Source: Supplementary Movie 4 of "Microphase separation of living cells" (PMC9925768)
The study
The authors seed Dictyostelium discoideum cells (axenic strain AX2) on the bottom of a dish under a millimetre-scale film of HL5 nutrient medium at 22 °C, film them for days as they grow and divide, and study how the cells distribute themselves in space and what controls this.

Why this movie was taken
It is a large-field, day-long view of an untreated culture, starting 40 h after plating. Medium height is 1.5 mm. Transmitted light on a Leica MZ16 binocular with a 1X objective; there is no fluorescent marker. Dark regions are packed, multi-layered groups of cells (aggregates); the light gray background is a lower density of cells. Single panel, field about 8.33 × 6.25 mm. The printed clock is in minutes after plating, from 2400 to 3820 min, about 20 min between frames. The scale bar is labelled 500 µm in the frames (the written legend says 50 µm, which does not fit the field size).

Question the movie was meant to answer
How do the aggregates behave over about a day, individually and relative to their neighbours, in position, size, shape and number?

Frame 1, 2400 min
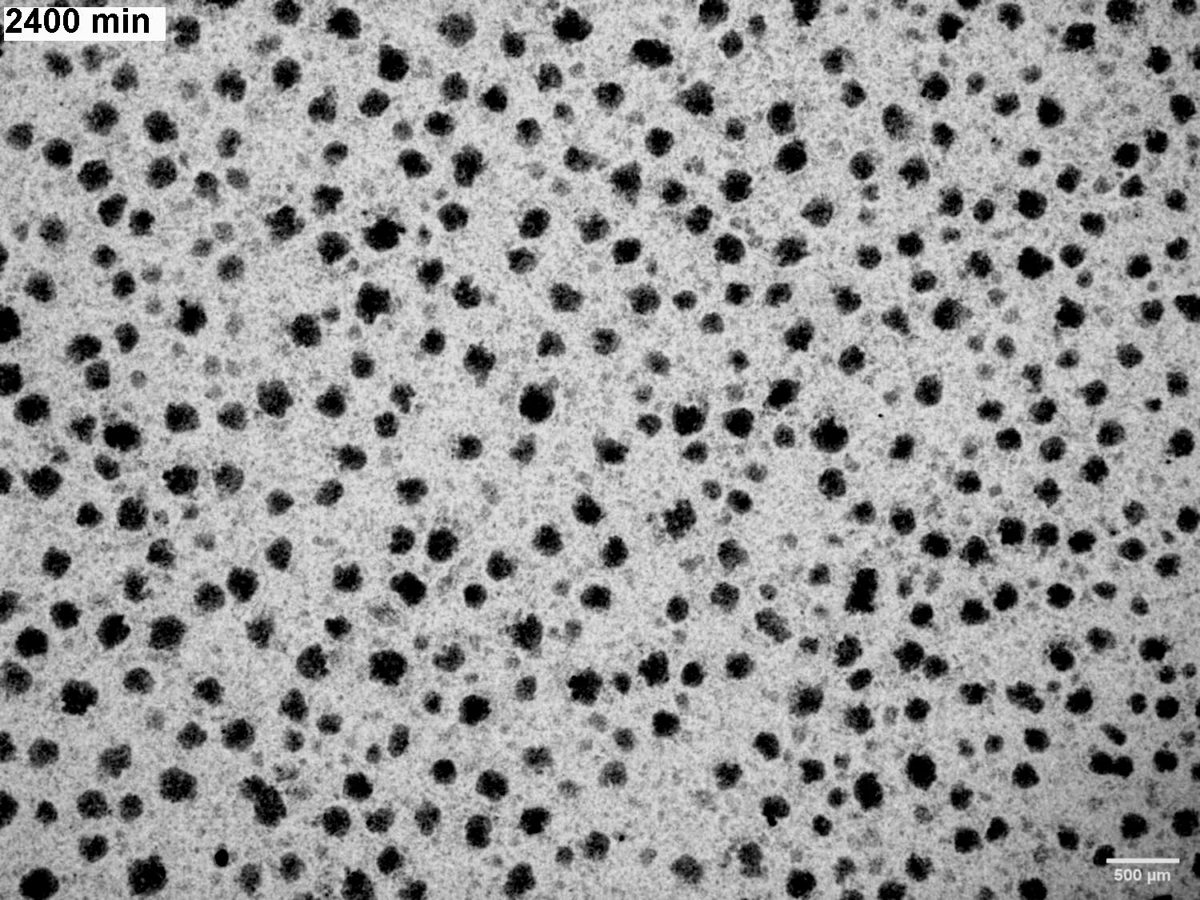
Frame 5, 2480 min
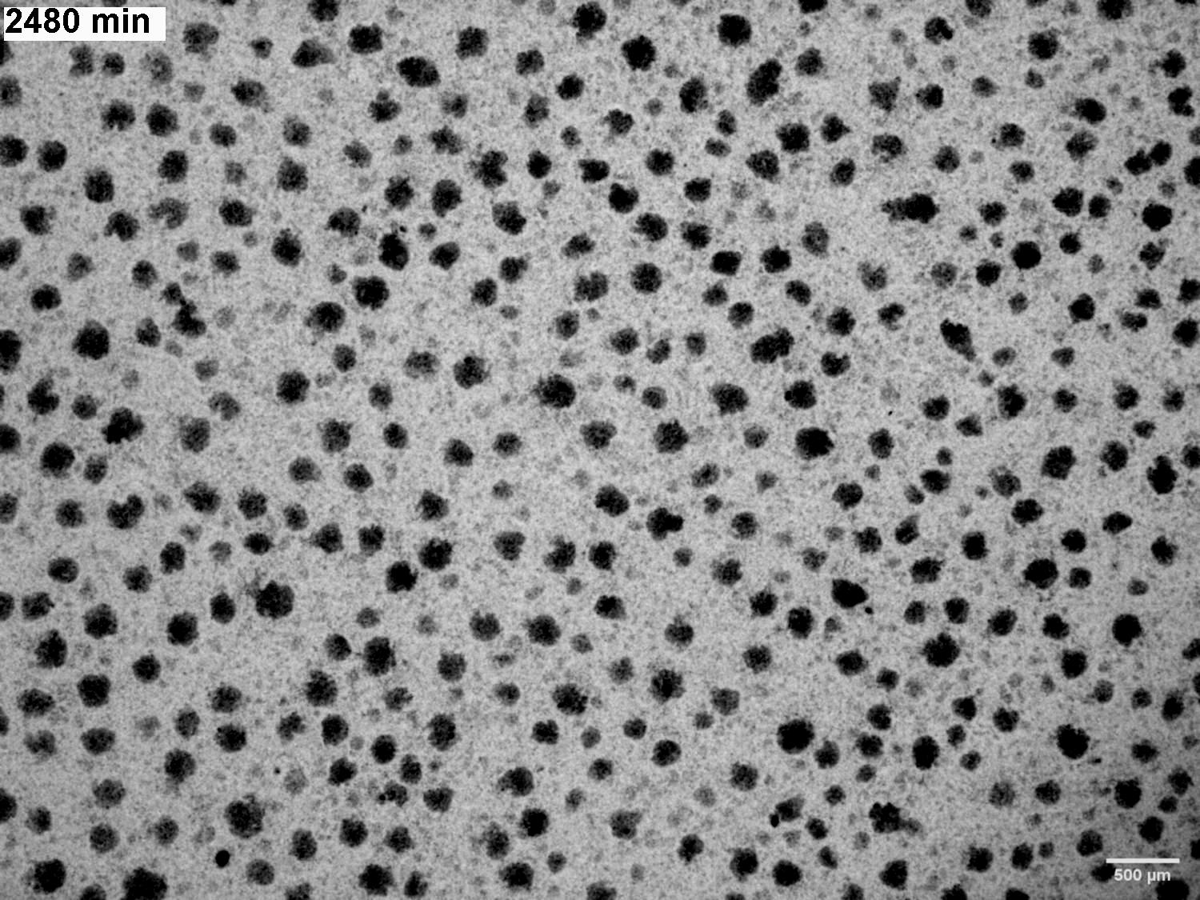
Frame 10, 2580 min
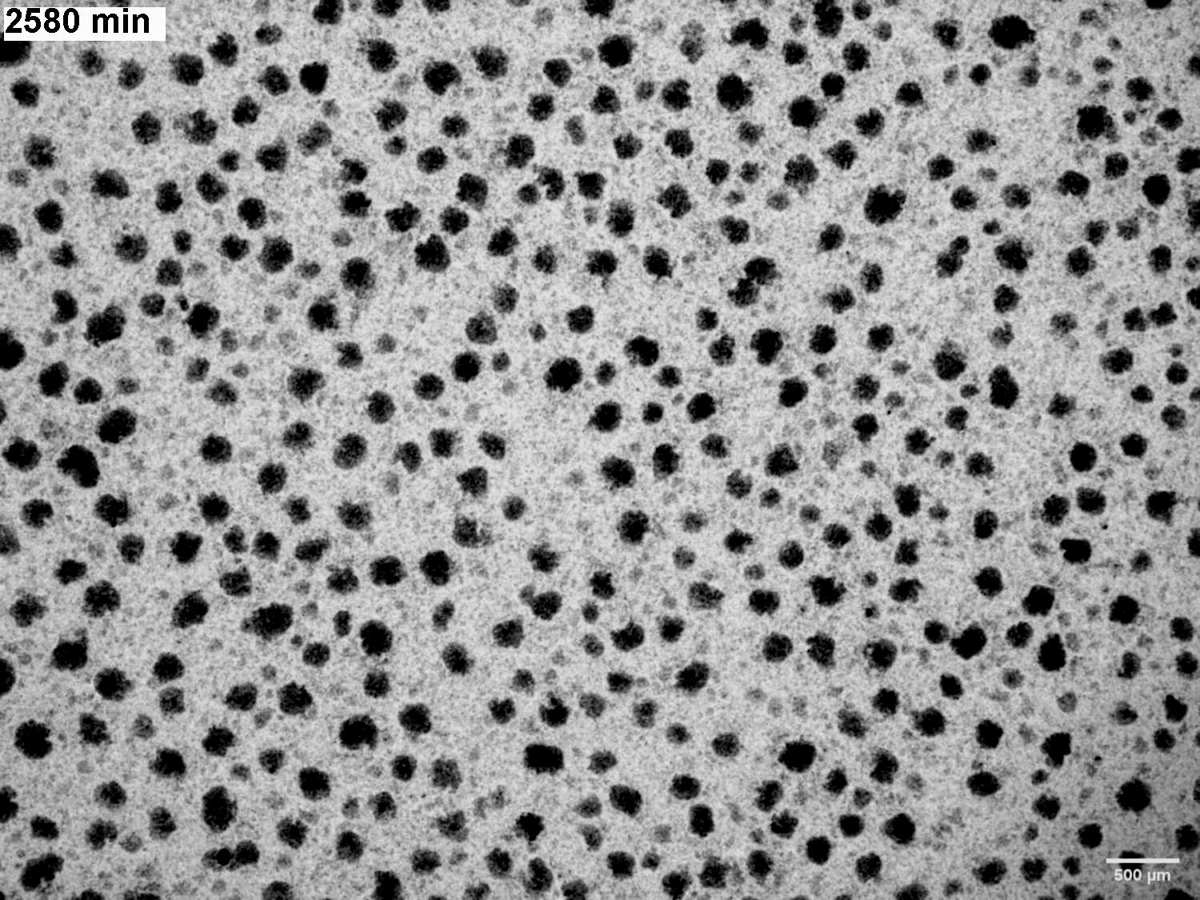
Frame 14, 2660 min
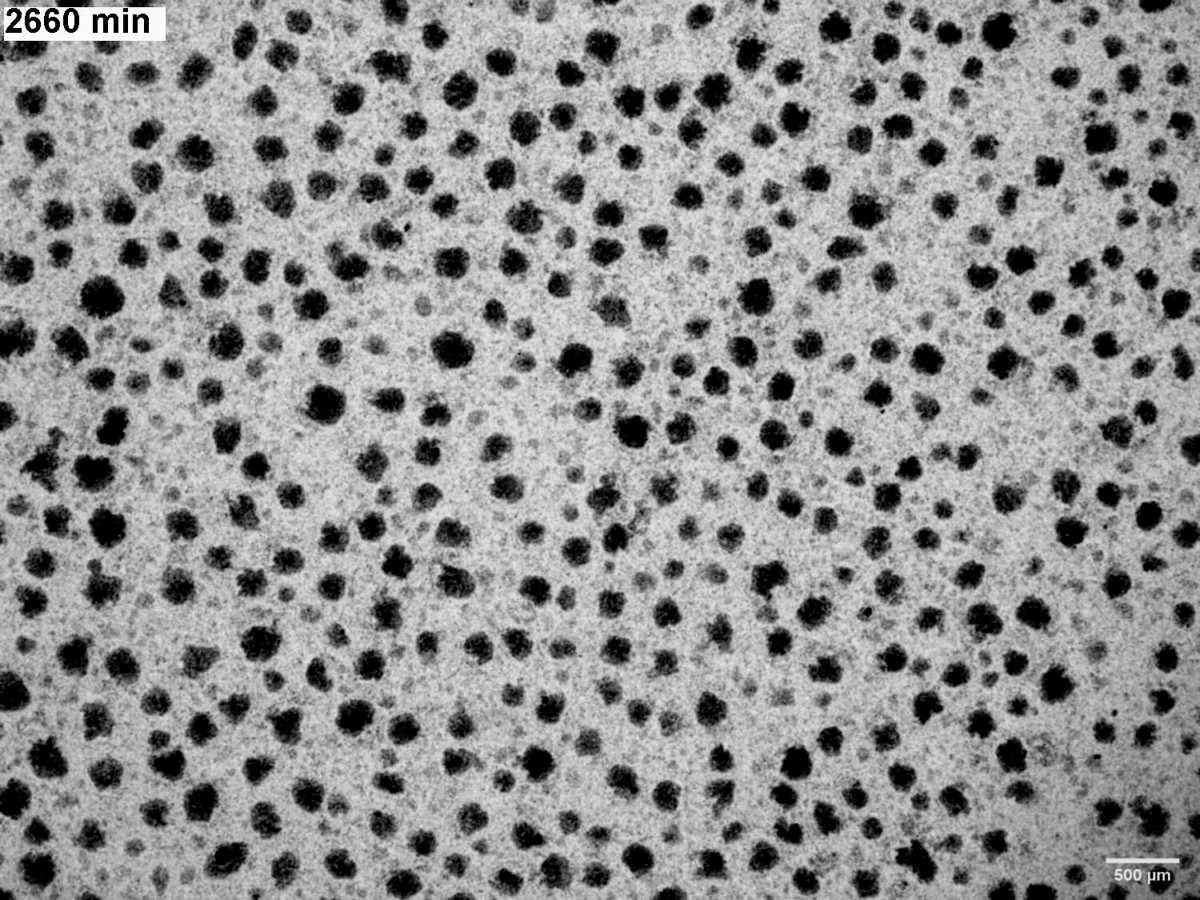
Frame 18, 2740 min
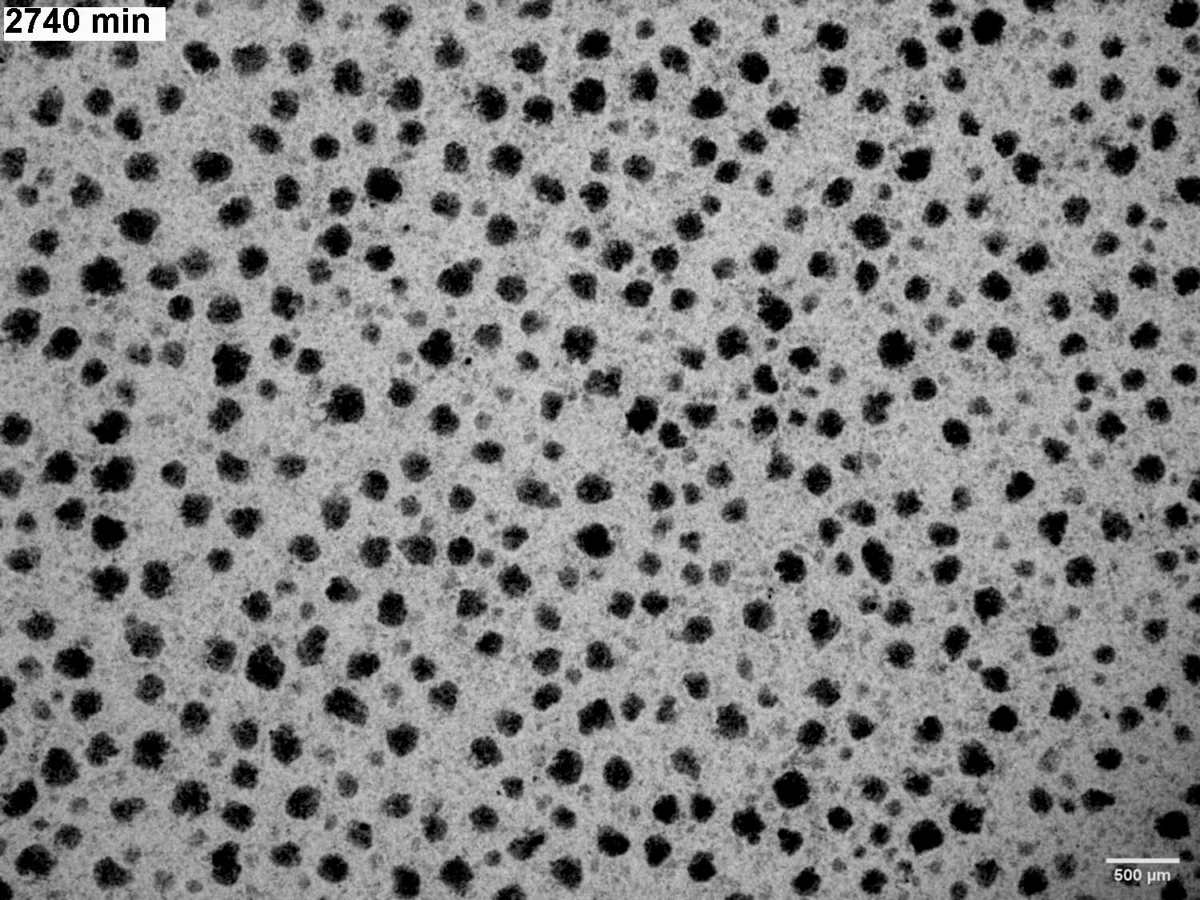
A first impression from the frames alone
Aggregate number is held steady by fusion balanced with formation of new clusters, hardly at all by splitting. Tracking in the notes gives nearly 400 joinings but only about a dozen partings, with one clear division, yet the count stays near 345 to 380 for a day. Some 160 pale clusters grow in the gaps to aggregate size without fusing. So the population turns over about once, losing bodies by merging and gaining them from the carpet, with little exchange by fission. An equilibrium-like arrested pattern should hold each domain near a preferred size, with oversized bodies splitting back. Simple coarsening should lower the count. Continual merging and re-emergence resembles the behaviour of chemotaxis models with growth (established in theory). That it is the steady state here is inference.

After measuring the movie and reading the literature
Amoeba clumps merge, rarely split, and form anew
In one day-long film of crowded amoebae, larger clumps merged 290 times and split at most 3 times, yet their number stayed level because new clumps grew up in the gaps between them.

Untested first: no movie blocks cell division or samples a large field at true plateau, so why new clumps appear, and whether this is a steady state, cannot be decided. The stationarity test that could be run came out against it: covered area rises from 20 to 32% and mean radius from 91 to 112 um, and the paper's own 1.5 mm size curve is still rising at these hours.

Seen: Dictyostelium under a thin film of medium gathers into dark, mobile clumps. Their number stays level, 367 to 381, or 315 to 335 for those of at least 300 pixels. They move about 6 pixels between frames against a spacing of 42, so identity is reasonably safe. I counted mergers, then ran the same detector on the movie played backwards to count splittings. At 300 pixels and above there were 290 lasting mergers and 3 splittings; with small pieces and no persistence rule, 554 and 73. All 16 sampled mergers are plain by eye, and none of the 14 largest splitting calls is a clear division. Meanwhile 245 small clusters grew to mature size and 6 mature ones faded. Of the 245, 139 grew without a large jump. They appear no nearer to mature clumps than random gap points, with only a slight excess just after a clump has passed. The 245 do not cover all 290-310 losses; the remainder was not traced individually.

Away from mergers, small clumps grow, those near 105-125 um radius hold, and larger ones shrink by about 1-3% per hour. That is a preferred size without splitting, so the reader's argument that oversized clumps should split is not needed. That cells leave one by one is inference. After a merger, area hardly falls beyond the first two frames, so correction is slow.

Elsewhere: Movie 1 repeats the bias, 49 against 9, but late it is only 19 against 6. In the authors' fixed-number simulation there is no such bias, 104 against 128. So two cultures of two favour merging; the full cycle with births was counted in one.

The paper mentions merging and occasional fission, yet its supplement says the clumps of this movie move without merging, which the recording contradicts. I found no event counts in what I read; Figs 2, 3 and 5 were not viewed. Nearest opened work is the source itself. New are the counts and the contrast with the simulation. Nucleation plus coalescence is a known pair, so I call it a new case of a known kind.

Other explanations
1. Unfinished pattern (about 60% as a contributor, compatible with the above): area still growing; in Movie 1 the bias weakens from 15 v 0 (frames 61-110) to 33 v 9 (frames 111-180) at >=300 px, any persistence, and 19 v 6 in the last 35 frames. The main-movie ratio should not be taken as the plateau value.
2. Births seeded by shed fragments (about 10-15% as main source): against it, edge distance and 5-frame history. For it, the small 1-2 frame excess and 46 persistent small separations, median small partner 193 px. Fragments too faint to track remain possible seeds.
3. Fission missed at 20-min sampling (about 5%): products would stay visible for hours unless they re-fused at once, and such split-and-refuse cannot change the count; the detector finds 290 separations in the reversed movie.
4. Tracking losses hide fissions (about 5%): 41 tracks start at >=300 px in the sensitive segmentation, 8 in the interior in the main one. Even if all 41 were fissions, fusions exceed them about sevenfold.
5. Chemotaxis-with-growth dynamics as mechanism (about 25%): similar appearance, but division is not blocked in any movie and the authors argue cell number is constant at steady state. Not distinguishable.
6. Segmentation, focus or lamp artefact (about 2%): level count and growth survive background flattening; growth holds at four thresholds; events visible by eye.

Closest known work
Nearest opened: PMC9925768 (source). Same: the system, merging, occasional fission and melting stated in words. Left as new: the counts (290 v 3; 245 births; level number), the time-reversal comparison with the authors' own simulation, and that SI-A's 'without merging' does not hold for Movie 4.
PMC9626439 (opened by keyword): chemotactic self-organisation model; the passages returned hold no merging-and-emerging result.
Not opened, abstract opening only: PMC8759663 (Enterobacter cloacae aggregates form, migrate, merge; different organism; re-emergence not mentioned in the part seen); PMC10104779 (condensate sizes from nucleation then coalescence; same pair of processes, molecular scale); PMC2829040 (simulated Myxococcus aggregates form and dissolve).
From memory only, not found by my searches: Painter and Hillen on merging-emerging chemotaxis models with growth; Cates and colleagues on arrested phase separation in reproducing bacteria. Leads, not tests.

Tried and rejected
Measurements that went against the reading, all kept: (a) steady state: area +60%, radius +23%. (b) Fission is not negligible when small pieces count: 73 of 627 events at >=150 px. (c) Movie 1 late: 6 of 25 events are fissions at >=300 px, 13 of 46 at >=200 px; several of its largest fission calls are doubtful by eye, one or two convincing. (d) 106 of 245 births have a jump on the way. (e) Traced births (245) fall short of the fusions. (f) Small excess of births 1-2 frames after a mature aggregate stood there. (g) 41 tracks start already large. (h) Little size correction after fusion beyond the first 2 frames.
Rejected: 'no merging' of SI-A; births mainly as debris; strict steady state. The first Movie 1 segmentation picked up carpet texture and was redone with heavier smoothing. The simulation has no matched minutes per frame and different domain shapes, so only its ratio is used. The size-drift windows exclude detected fusions and jumps; undetected small mergers could bias growth up, lost tracks could bias either way.

